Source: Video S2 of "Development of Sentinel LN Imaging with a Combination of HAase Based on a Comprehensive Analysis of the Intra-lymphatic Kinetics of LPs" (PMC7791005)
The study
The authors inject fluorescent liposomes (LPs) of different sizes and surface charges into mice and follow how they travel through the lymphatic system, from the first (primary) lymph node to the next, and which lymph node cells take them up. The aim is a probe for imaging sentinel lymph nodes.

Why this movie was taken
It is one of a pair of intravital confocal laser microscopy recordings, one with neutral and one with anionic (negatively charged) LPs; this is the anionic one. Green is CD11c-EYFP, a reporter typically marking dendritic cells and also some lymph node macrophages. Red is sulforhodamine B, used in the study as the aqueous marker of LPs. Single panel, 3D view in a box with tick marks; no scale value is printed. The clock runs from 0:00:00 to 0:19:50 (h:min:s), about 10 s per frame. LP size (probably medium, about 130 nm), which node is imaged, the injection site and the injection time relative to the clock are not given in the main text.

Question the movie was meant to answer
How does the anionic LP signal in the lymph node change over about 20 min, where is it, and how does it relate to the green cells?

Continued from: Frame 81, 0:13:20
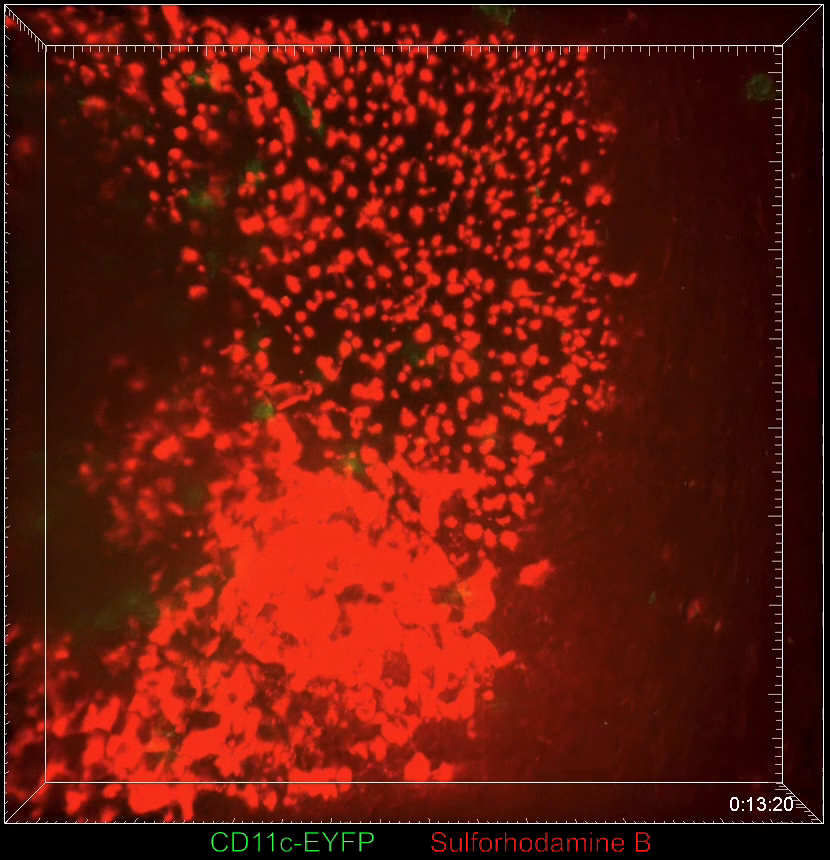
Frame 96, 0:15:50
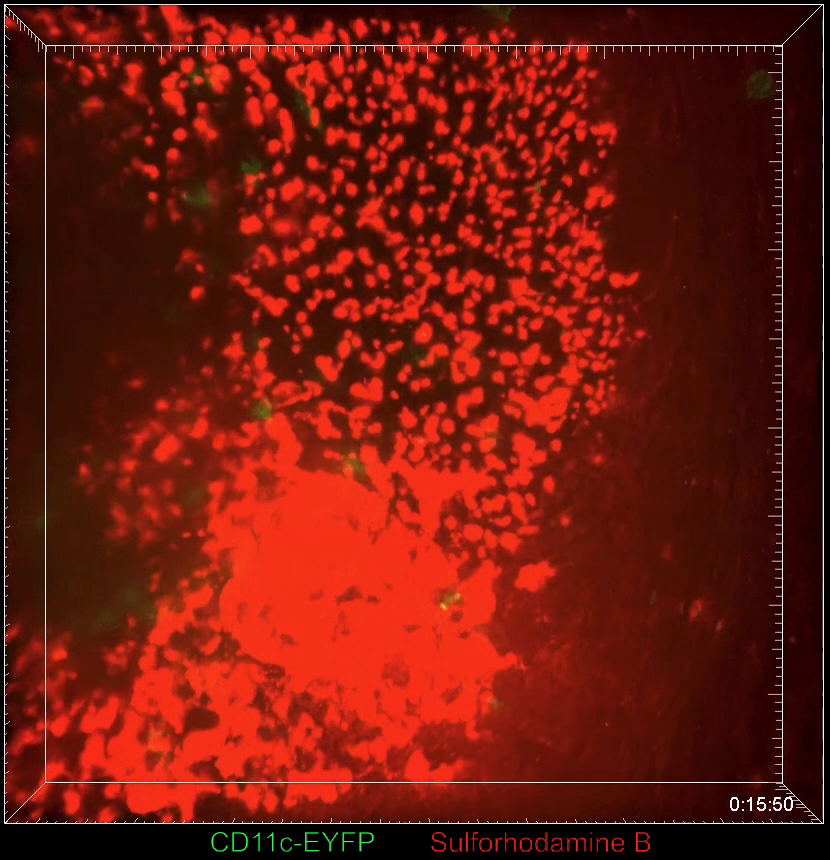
The node is still retaining liposomes almost 14 minutes after the marked injection, with loading now mostly filling in established sites. The network's core closes into a more continuous mass and its remaining cell-sized gaps shrink, though glare from saturated dye contributes. Spots hold position, widen and begin to merge with neighbours, but the dimmer ones now brighten very little. A few more become visible along their outer border, which supports slower or weaker capture there.

The CD11c-EYFP cell in the network gap changes most. The mixed patch beside it is gone by about 0:13:40, while an EYFP-positive body comes up inside the gap and spreads until about 0:14:30. A dual-signal point sits at the gap's rim from about 0:13:30 and brightens, and a second stands out across the gap by 0:15:10. They could be liposomes in endocytic vesicles or bound to the cell surface. Uptake alone would not raise EYFP, however, so the cell probably also changed shape or moved within or into the gap, and overlap with loaded neighbours remains possible. Another faint EYFP-positive patch emerges at the network's edge. Other CD11c-EYFP cells keep discrete deposits at most, and none fills throughout.

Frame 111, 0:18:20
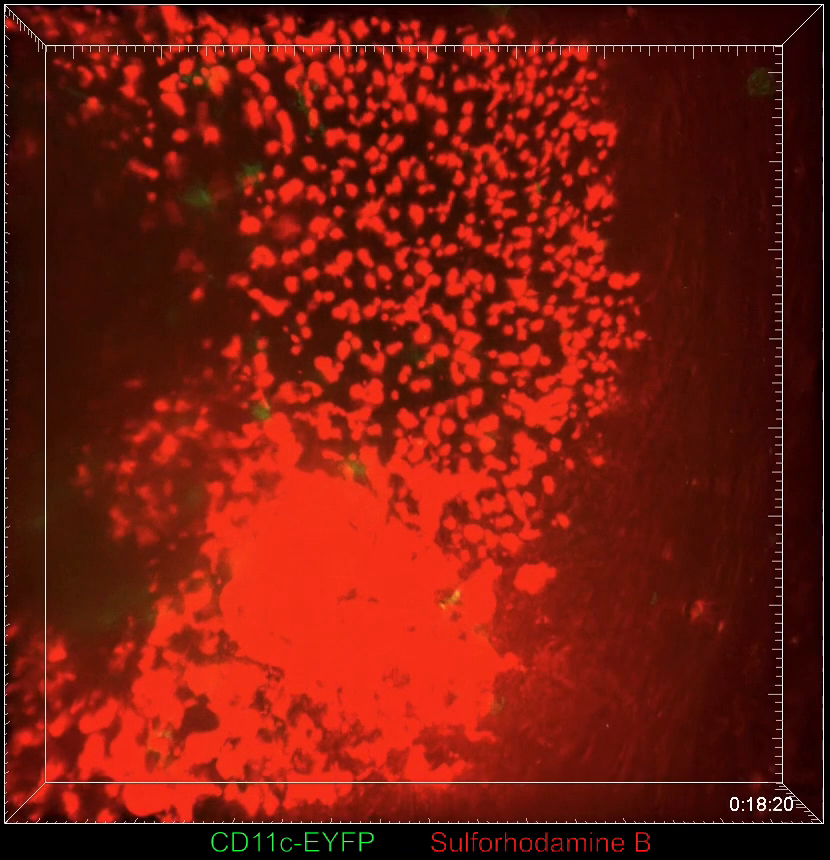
The node is mostly holding what it captured, about 16 minutes after the marked injection, and adds little more. Most spots keep their places and change little in brightness, so captured liposomes are not washing out in bulk, as expected if macrophages or sinus walls retain them. Total sulforhodamine B signal still creeps up by about 6% over the interval, partly in the diffuse haze. The network's core still closes a few remaining gaps, but saturation prevents telling slow loading from spreading glare.

A few deposits near the CD11c-EYFP cells on the cell-rich side blur or fade while those cells stay visible; a small local depth change is likelier than release. Beyond the spots' outer border, the weak haze shows wavy, fibre-like texture more clearly. This may be capsule or surrounding connective tissue, tinted by leaked dye or scattered light, rather than more capturing cells.

The CD11c-EYFP cell in the network gap keeps its dual-signal points, now rearranged into a short streak. Persistence supports association with liposomes, but still not internalisation. On the cell-rich side, one star-shaped CD11c-EYFP cell overlaps bright deposits at its base while its neighbour shows none that are clear, so association differs even between adjacent cells.

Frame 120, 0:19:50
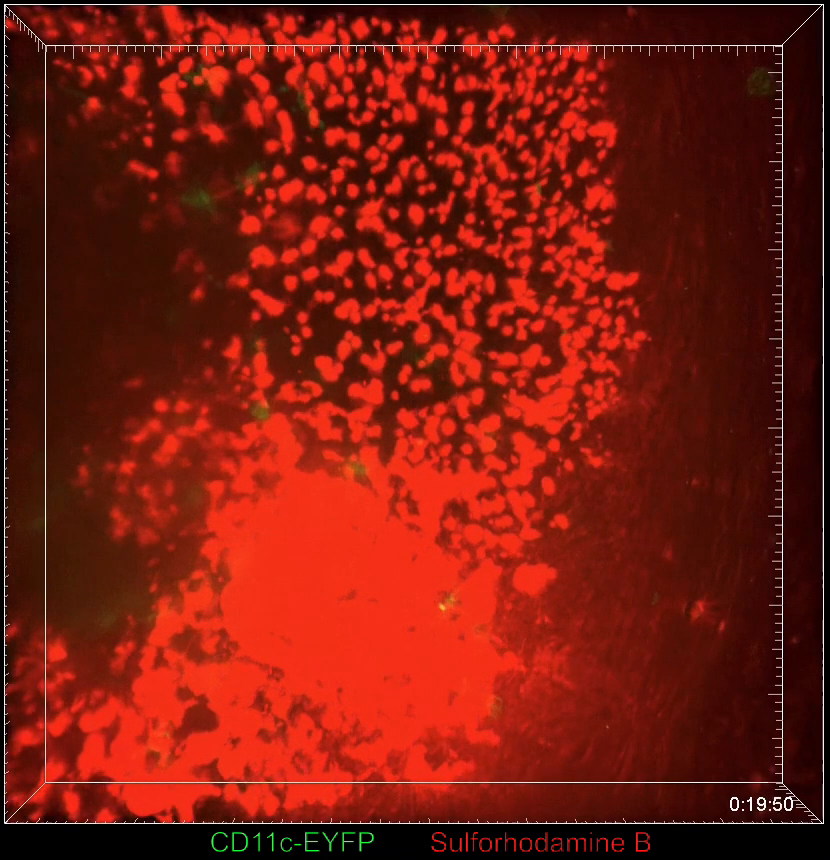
The node ends the recording holding its load, almost 18 minutes after the marked injection. The spots keep their positions and nearly their shapes over these 90 s, and no bulk washout appears, so most captured liposomes, or at least their dye, stay at the sites that first trapped them. Total signal still rises by about 3%. The network's core loses a few more of its small gaps, but saturation still hides whether lymph is adding liposomes there or they are slowly leaving.

The CD11c-EYFP cell in the network gap concentrates its dual-signal streak into a brighter point with a fainter remainder. Vesicles clustering inside the cell would look like this, but so would a change in cell shape or overlap with loaded neighbours. On the cell-rich side, the star-shaped CD11c-EYFP cell reaches toward its neighbour with a thin process, clearest near 0:18:50 and weaker by the end. It meets a dye-bearing strand between them, so resident cells are still moving processes among the deposits.

Over the whole movie, anionic liposomes are captured quickly and retained mainly outside strongly EYFP-positive cells, with small deposits on several of those cells. Sinus macrophages and lining endothelium remain the likeliest holders, though neither is labelled here.

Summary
Lymph carries material from the skin into the node's sinuses, where macrophages and lining endothelium can capture it. Until the marked subcutaneous injection at about 0:02:10, the node showed resident CD11c-EYFP cells and a few spots that predate the dose, probably autofluorescence or debris. The tissue then shifted as a whole. Sulforhodamine B appeared as haze at 0:02:30, then as strands at about 0:02:50 that brightened in place into a branched network. From about 0:03:40, a neighbouring field of separate spots emerged.

Both patterns intensified fast until about 0:08:20. The network's core merged into a saturated mass, while spots widened at fixed tissue positions, some merged, and more were added at their outer border. Brightening of the dimmer, unsaturated spots slowed to about a third of its earlier rate by 0:10:50 and was slight after 0:13:20. The node therefore captured liposomes, or at least their dye, at fixed sites and kept most of it to 0:19:50 without visible bulk washout. Sinus macrophages and endothelium are the probable holders, but neither is labelled here. Later work from the same group reports that uptake by sinus macrophages matters for retention of anionic liposomes in lymph nodes (PMC8465215).

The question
The movie answers this partly. Timing and pattern are clear: little signal at 0:00:00 and 0:02:20, a network and spots by 0:05:50, slowing gain after 0:08:20 and retention at 0:19:50. Saturation hides the late kinetics in the network's core, and slowing in the spots could mean less delivery or fuller sites.

The relation to CD11c-EYFP cells is less certain. Most signal lies outside strongly EYFP-positive cells, and none fills throughout. Several carry discrete deposits, the first from about 0:03:50, and one cell in a network gap gains dual-signal points from about 0:13:30. This suggests association but not proven uptake, and bright dye may hide weak EYFP.

In the companion neutral recording, haze starts at about 0:03:00 and levels off by about 0:13:00, but compact deposits stay sparse: under 2% of the field at 0:19:50, against about 15% here. Negative charge therefore goes with stronger local capture in this pair, although field, animal and display may differ.

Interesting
1. Spots and network stay distinct side by side. They may be subcapsular sinus macrophages over a follicle and a sinus meshwork near the medulla, the site where lymph-borne dextran collects in mice (PMC9251010). The network leads the spots slightly, so it may not be fed only through the spot field. I am confident of the two patterns but only moderately of their identity. Labelling CD169, F4/80 and LYVE-1 in the same node, then depleting macrophages with clodronate, would test this.

2. The spot field's outer border advances from 0:05:50 to 0:19:50, more slowly with time. Individual spots do not move outward, so new sites become labelled. Slower or weaker capture sites may fill late, perhaps as nearer ones saturate. I have low to moderate confidence, because depth shifts could reveal existing spots. Dose variation with a stable capsule marker would separate these.

3. CD11c-EYFP cells differ in their contact with dye. Some carry a deposit within about two minutes of injection, while the gap cell shows lasting dual-signal points only after about eleven, despite heavily loaded neighbours. It might acquire liposomes slowly or from those neighbours, or have moved onto them. My confidence is low, since overlap remains possible. High-resolution single optical sections with a membrane label, a lipid-anchored second dye and endocytosis inhibitors would show whether intact liposomes enter these cells.

